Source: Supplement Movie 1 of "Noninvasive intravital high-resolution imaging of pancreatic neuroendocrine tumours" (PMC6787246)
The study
The authors isolate pancreatic islets from 6-week-old Rip1Tag2 (RT2) mice, whose beta cells express the SV40 large T oncogene, before tumour growth begins. They implant them into the anterior chamber of the eye of host mice, where they engraft on the iris, and image the tumours and their blood vessels through the transparent cornea of the anaesthetised animal.

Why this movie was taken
It is part of the basic description of RT2 tumours and their vasculature, without drug treatment. A single greyscale wide-field view shows one RT2 tumour in the eye after intravenous injection of FITC-dextran 500 kDa, a fluorescent tracer carried in the blood; bright signal reports the tracer. Wide-field images include out-of-focus light. The coloured circle and arrows are annotations added by the authors at a tumour microvessel, not signal. The movie is described as real-time, but frame interval, duration, tumour age and scale are not given.

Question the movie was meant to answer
What does blood flow look like in the vessels of a living RT2 tumour?

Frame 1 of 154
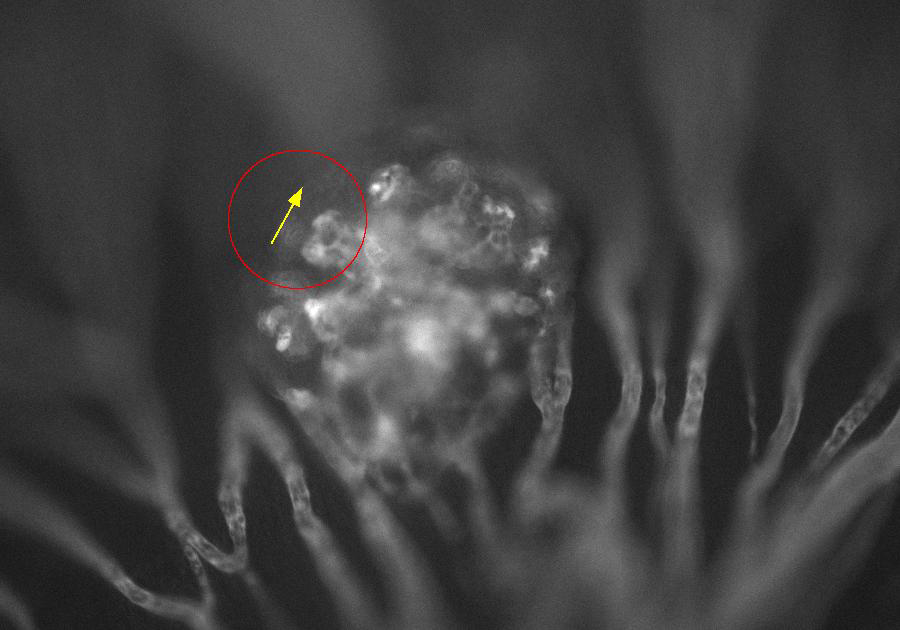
The RT2 tumour has engrafted on the host's iris and is connected to the circulation: FITC-dextran injected into a vein fills both the iris vessels and a dense vascular tangle within the tumour. Its beta cells, driven to proliferate by SV40 large T, are unlabelled and probably occupy the dark gaps between vessels. In other work, RT2 islets recruit new vessels through VEGF signalling, and grafts in the eye are revascularised largely from the iris; here, iris vessels run up to the tumour's margin.

The 500 kDa dextran should stay mostly in plasma, while red cells exclude it. Dark specks inside several iris vessels are therefore probably red cells, natural flow markers that the movie can follow as they move.

The two beds differ in form. Iris vessels are long and fairly even in calibre, whereas tumour vessels twist into loops, meshes and bulbous clusters at the rim, as expected of disorganised angiogenic growth. The brightest patches could be dilated or overlapping vessels, slow plasma-rich pockets or leaked tracer; out-of-focus light makes the tumour core especially ambiguous.

The tumour is thus reached by blood, but a single frame cannot show flow. The authors' arrow marks a microvessel at the rim, and the coming frames will test whether blood there moves steadily, stalls or reverses.

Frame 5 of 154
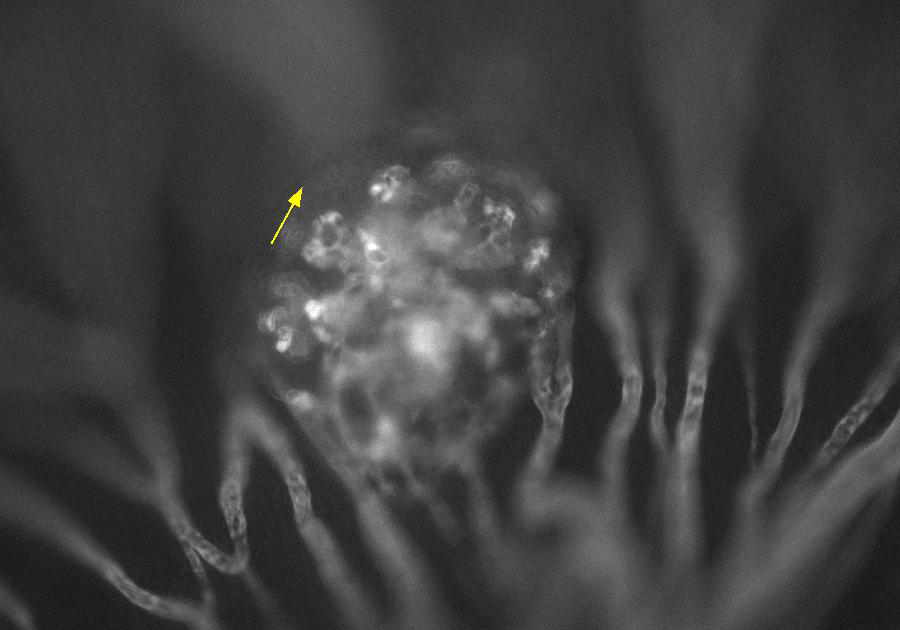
Blood is moving through the iris vessels and through the marked part of the tumour. In the iris vessels the dark specks rearrange while the vessel outlines stay put, which supports reading them as red cells carried in labelled plasma. Their pattern changes too much over these few frames to match one cell with the next, so direction there cannot be read yet.

The rim cluster inside the authors' circle is slower and can be followed: its bright and dark patches creep along its outer arm toward the tumour's far tip, then over the top and inward. This matches the authors' arrow beside it, so the cluster is probably the marked microvessel or part of the same channel.

A small looped vessel just inside the cluster also changes strongly. Its signal is patchy at first, then concentrates into a bright spot beside a clear ring. A plasma-rich stretch between red cells may have entered the loop, as happens when red cells divide unevenly at branches. Several neighbouring loops also look crisper, so a slight focus shift could contribute.

The brightest patch in the core holds steady, which cannot distinguish smooth flow from stasis. No remodelling is evident.

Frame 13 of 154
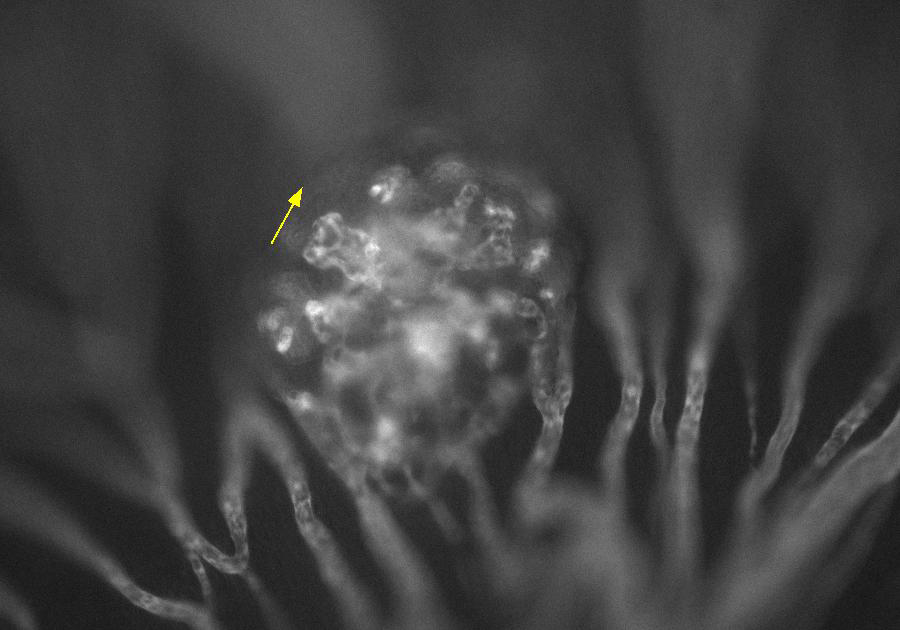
Blood in the marked region is being exchanged, and it flows in one direction. Red-cell-sized dark spots and bright plasma patches travel up the rim cluster's outer arm toward the tumour's far tip and bend over its top, as the authors' arrow indicates. The cluster is therefore a looped vessel around a central dark hollow, and the hollow, which stays in place, is probably tissue enclosed by the loop.

The bright spot in the small inner loop fades within a few frames, and bright-edged, dark-centred patches now run between that loop and the cluster. A plasma-rich pocket has probably washed on and been replaced by red cells, with labelled plasma left as thin films around them. Such quick loss argues against leaked dextran there, since 500 kDa tracer in tissue should clear slowly. The linked pattern suggests one tortuous channel.

A beaded loop at the opposite margin becomes clearer while the cluster at the tumour's far tip softens, so a small focus shift may contribute.

Iris red-cell patterns keep rearranging, confirming ongoing supply. The core patch holds steady, leaving perfusion there unresolved.

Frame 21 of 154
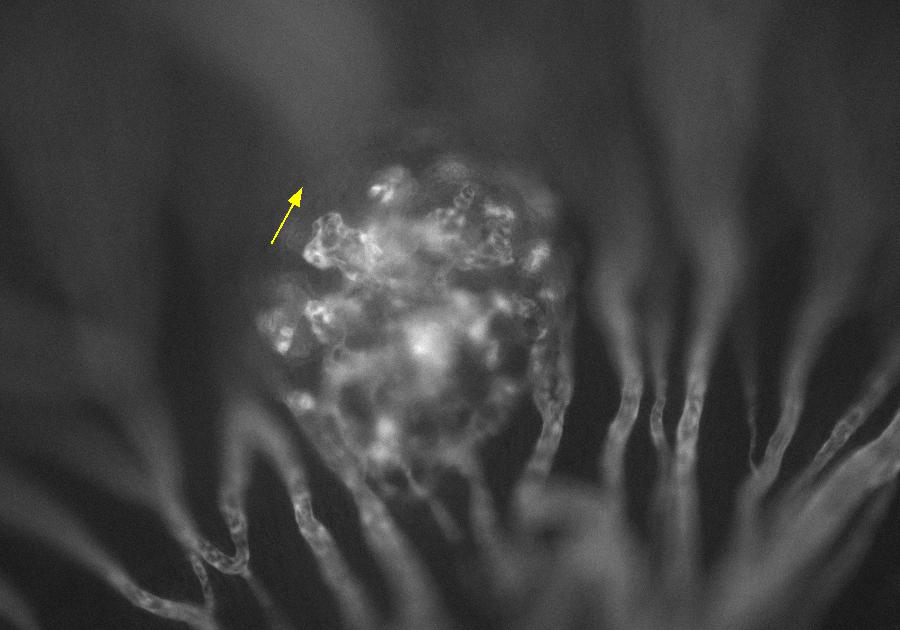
Blood keeps renewing in the vessels at the tumour's edge, at very different speeds. In the forked vessel along the margin opposite the arrow, the speckle of red cells and plasma is replaced between frames, yet the shifted pattern matches best a long step up the trunk, from the iris toward the fork. Blood therefore runs from the shared trunk into the fork, so this vessel probably feeds the tumour and divides at its margin.

In the rim cluster beside the arrow, blood covers less than a tenth of that distance per frame. It still moves along the outer arm toward the tumour's far tip, so the marked route is slow but steady. High resistance in a narrow, tortuous vessel would explain the difference.

The small cluster below the marked one turns from a nearly solid bright patch into a mesh with dark centres, probably as red cells displace plasma. The marked cluster's inner end brightens and fades repeatedly, suggesting variable red-cell packing, while its main dark hollow persists as tissue enclosed by a vessel loop should.

The core's slight flicker does not establish flow, and no vessel remodels.

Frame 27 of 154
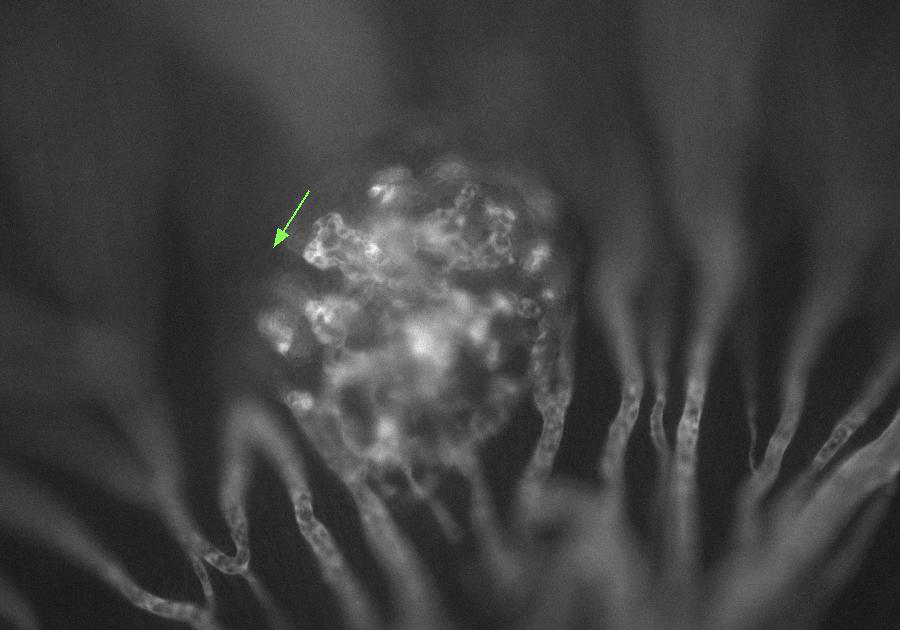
Blood in the marked rim microvessel reverses direction. The dark and bright patches that had been moving up the rim cluster's outer arm slow, turn, and move back down it toward the tumour's base; the authors' arrow flips at the same moment, at frame 24. The turn is complete within a frame or two, and the movement of the contents supports it independently of the arrow.

The small inner loop changes with it. Its tracer had shifted shape from frame to frame; as flow turns, it settles into a compact bright spot that then hardly changes. Plasma there is probably close to still, which suggests that the loop lies on a route that loses most of its throughput when the cluster runs backward.

Reversal is plausible in a looped mesh, where a segment linking two routes may have almost equal pressure at its ends. Red cells lodging in or leaving a neighbouring branch could then tip the balance, as could pulsation or interstitial pressure. The other tumour vessels and the iris vessels keep renewing, so a local cause is favoured over a loss of supply. Blood flow alternating in direction through one vessel is known from other tumours [PMC2661770].

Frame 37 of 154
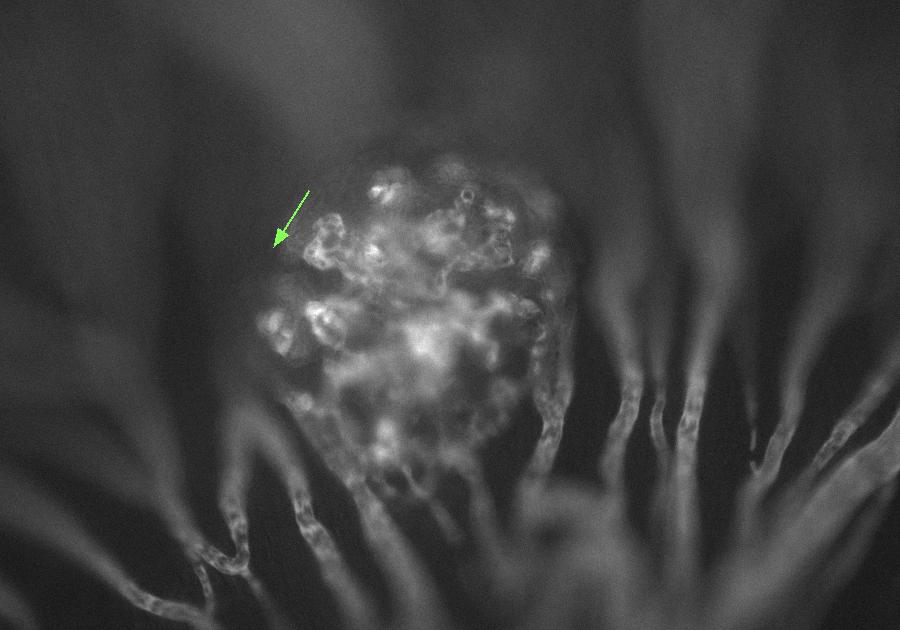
Blood in the marked rim microvessel keeps its new direction: the contents of the rim cluster move steadily down its outer arm toward the tumour's base, in agreement with the authors' arrow. They advance a little more slowly than before the reversal. The cluster's main hollow stays in place, as tissue enclosed by a vessel loop should, and the small inner loop holds an almost unchanging bright spot, so plasma there is probably nearly still.

Deeper in the upper mesh, a slender branch toward the core becomes distinct partway through. Labelled plasma may have entered a poorly filled channel, since sprouting is unlikely to open a vessel this quickly; a small focus change is an alternative. At the mesh's outer tip, a tracer ring with a dark centre appears, vanishes and returns within consecutive frames, which favours plasma around passing blood cells.

In one very thin iris vessel, flow stops. Its almost continuous tracer line breaks into bright segments separated by dark gaps, and from about frame 36 the pattern no longer moves. Red cells have probably stalled in a lumen they nearly fill, with plasma trapped between them. The fork's speckle keeps renewing, so supply elsewhere continues.

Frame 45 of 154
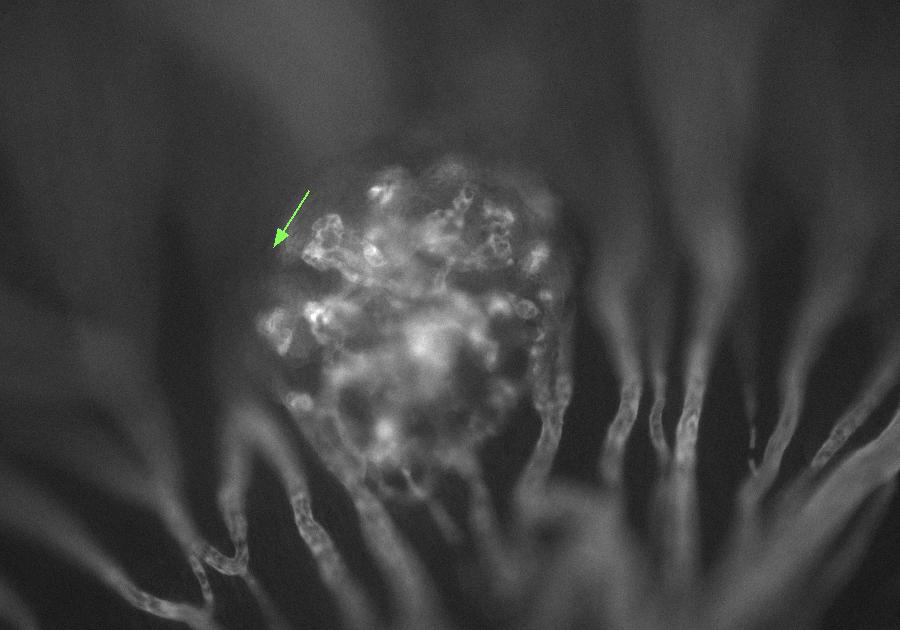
Blood keeps passing through the marked microvessel in its reversed direction: the rim cluster's contents still move down its outer arm toward the tumour's base. A continuous band of tracer now runs from the cluster's base toward the small inner loop, which strengthens the idea of one tortuous channel. The inner loop's bright patch becomes an oval with a dark centre and changes only gradually, so exchange there remains slow.

Other tumour vessels do not share the reversal. In the upper mesh, red cells keep streaming down the arm nearest the opposite margin and inward along its base, as before. At its outer tip, the tracer ring gives way to a beaded outline and re-forms within frames, so plasma around moving blood cells is likely. The slender branch toward the core remains visible.

The thin iris vessel stays stalled throughout: its bright plasma segments and dark gaps keep their places from frame to frame, while wider iris vessels beside it renew fully.

In the forked vessel, speckle renews in the trunk and outer limb. The inner limb's beads mostly stay put, so they are fixed vessel structure or overlapping loops more than cells in single file. The core's steady brightness says nothing about flow there.

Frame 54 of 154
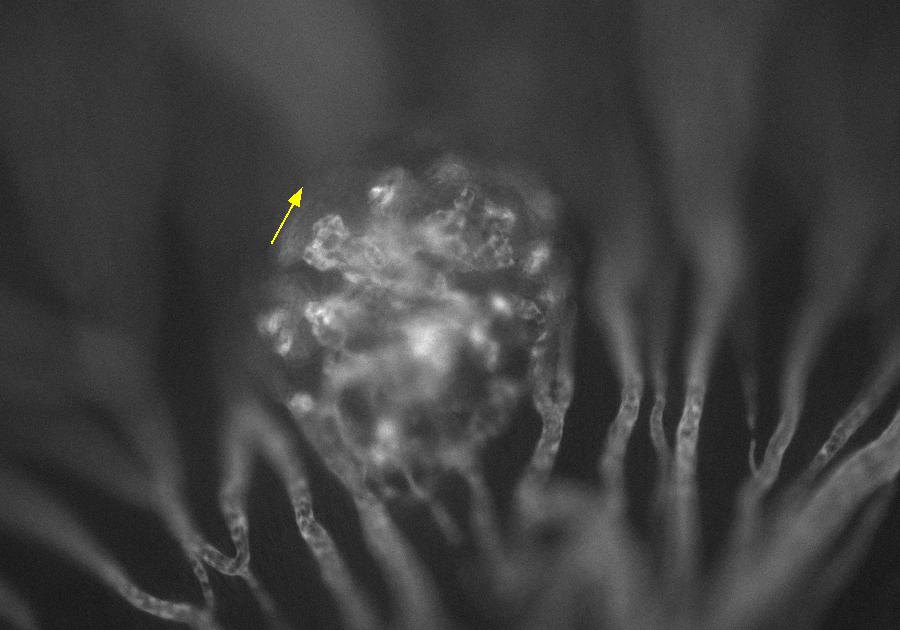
Blood in the marked microvessel reverses again. The rim cluster's contents slow, come almost to rest, and then move back up its outer arm toward the tumour's far tip; the authors' arrow flips with them, at frame 49. The base-directed phase lasted about 25 frames. A second switch suggests a segment whose two ends have nearly equal pressures, so that small changes elsewhere can set its direction.

The faint, streaked band between the arrow and the cluster, parallel to the arrow, becomes brighter. It may be part of the vessel the authors meant, although its own streaks cannot be followed.

At the flip, the small inner loop loses its long-held bright oval and turns speckled, changing strongly from frame to frame. Renewed throughput has probably washed out the plasma that sat there, so this loop's state follows the flow direction. The rim cluster becomes a mesh with several dark centres, as red cells displace plasma.

The thin iris vessel remains stalled until about frame 53, when its broken tracer line moves and rejoins, so flow there resumes. The fork's speckle renews throughout. The other readable tumour vessels keep their direction, so the instability is local.

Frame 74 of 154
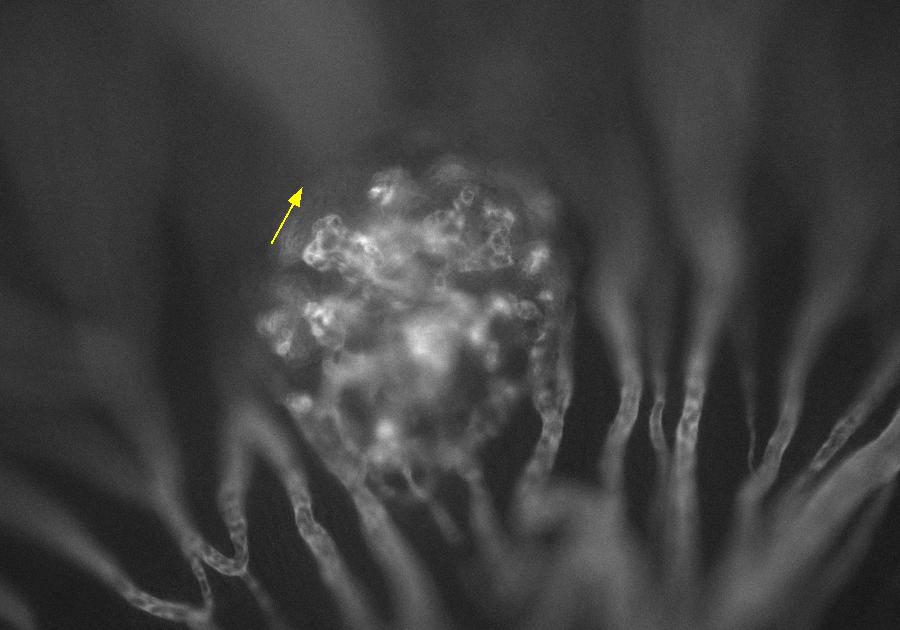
Blood in the marked microvessel keeps its restored direction: the rim cluster's contents move steadily up its outer arm toward the tumour's far tip, as the authors' arrow holds. This phase is therefore sustained rather than a brief rebound. The streaked band beside the arrow persists with shifting texture, but its cells cannot be tracked.

The small inner loop's tracer stays low and speckled for much of the interval, then gathers into a bright patch by the end. This refilling occurs without an arrow flip, so uneven arrival of red cells and plasma is enough to explain brightness alone. Its frame-to-frame restlessness, by contrast, continues as long as blood runs toward the tip, which fits active throughput.

The upper mesh keeps its own unchanged flow, down the arm nearest the opposite margin. At its outer tip, dark-centred tracer rings appear, deform and vanish between consecutive frames in one place. A stretch of vessel through which single blood cells pass explains this better than a fixed loop drifting in and out of focus.

The fork's speckle renews in the trunk and outer limb, so supply continues without visible remodelling.

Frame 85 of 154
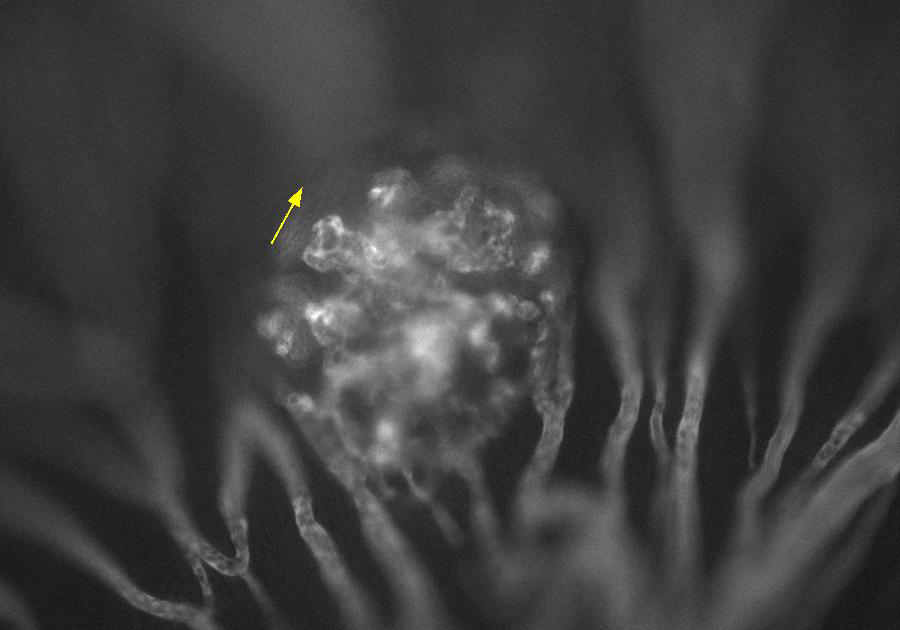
Blood in the marked microvessel still flows toward the tumour's far tip, and faster than before: the rim cluster's contents advance further per frame up its outer arm, in agreement with the authors' arrow. A vessel crossing the tumour toward the cluster's base quickens too, so it probably helps to supply this route. Direction is thus stable while speed and cell content vary.

The rim cluster helps separate tissue from blood. Its smaller dark centres travel along the arms, as red cells should, while its main hollow persists beneath a brightening cap, as tissue enclosed by a vessel should. The small inner loop keeps fluctuating and ends as a compact spot.

In the forked vessel's trunk, dark bars crossing the labelled plasma become distinct and reappear at the junction one frame later, moving from the iris toward the tumour. The column then becomes smoother. Red cells probably arrive in uneven groups on this feeding route, although faster flow could also blur them within an exposure. The limbs renew too. The core again shows no readable flow.

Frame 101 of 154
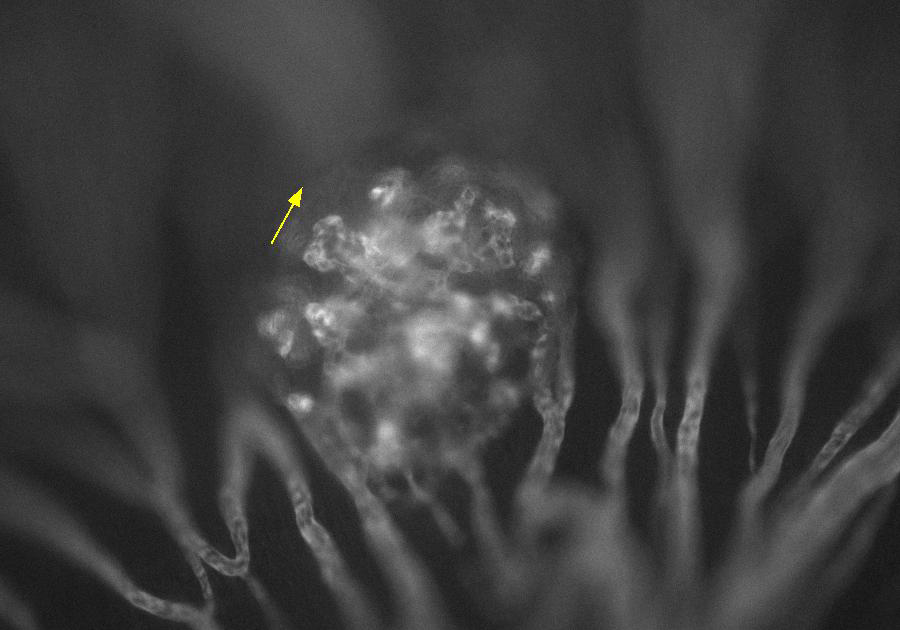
Blood in the marked microvessel still runs toward the tumour's far tip, and this is its fastest stretch so far: the rim cluster's contents climb its outer arm about half as fast again as early in the phase. The vessel crossing the tumour toward the cluster's base also stays quick, while the upper mesh keeps its usual pace. The change is therefore local to the marked route and what feeds it.

Red cells and plasma keep redistributing nearby. The small inner loop fills with brief, elongated patches of tracer, then returns to speckle. The cluster below it changes from a bright patch to rings with dark centres. Both changes fit plasma-rich stretches being replaced by red cells without any change in direction.

A slower change occurs at the tumour's base on the arrowed side, where a small vessel tuft beside the iris vessels brightens over most of the interval into a compact spot. Plasma has probably gathered there as fewer red cells entered; leakage is possible, and only later fading would argue against it.

The core patch ends dimmer and more diffuse, so it is not a constant tracer pool. Changed filling or a slight focus shift could explain this, and core flow remains unproven. The fork's speckle keeps renewing.

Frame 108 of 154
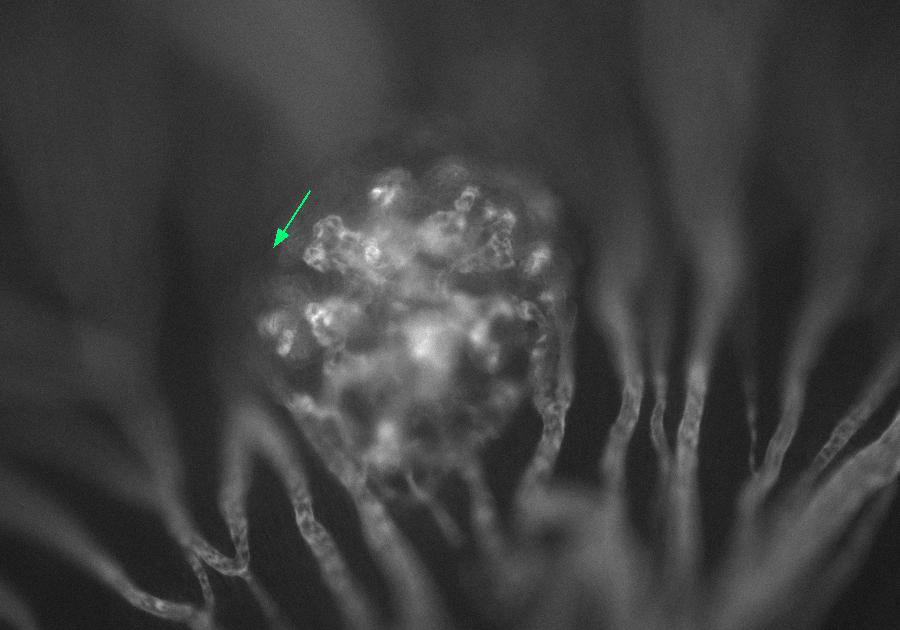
Blood in the marked microvessel reverses a third time. The rim cluster's contents, which had been moving quickly toward the tumour's far tip, turn within about a frame and move back down the outer arm toward the base; the authors' arrow flips with them, at frame 106. The tip-directed phase lasted 57 frames, more than twice the reversed phase before it, so the switching is irregular. This favours shifting local resistance, such as red cells plugging and clearing branches, over a regular pulse.

The small inner loop's speckle gathers into a tracer ring with a dark centre at the turn, and from then on the ring hardly changes. The earlier reversal toward the base stilled this loop too, so it probably loses throughput whenever the cluster runs backward. The ring may be a vessel seen end-on or nearly still plasma around a blood cell; whether a plug there causes the reversal or follows from it cannot be told.

The tuft at the tumour's base loses its bright spot in about a frame, so passing plasma is likelier there than leaked dextran. The core patch brightens again, through refilling or focus. Speckle in the fork keeps renewing, so supply continues.

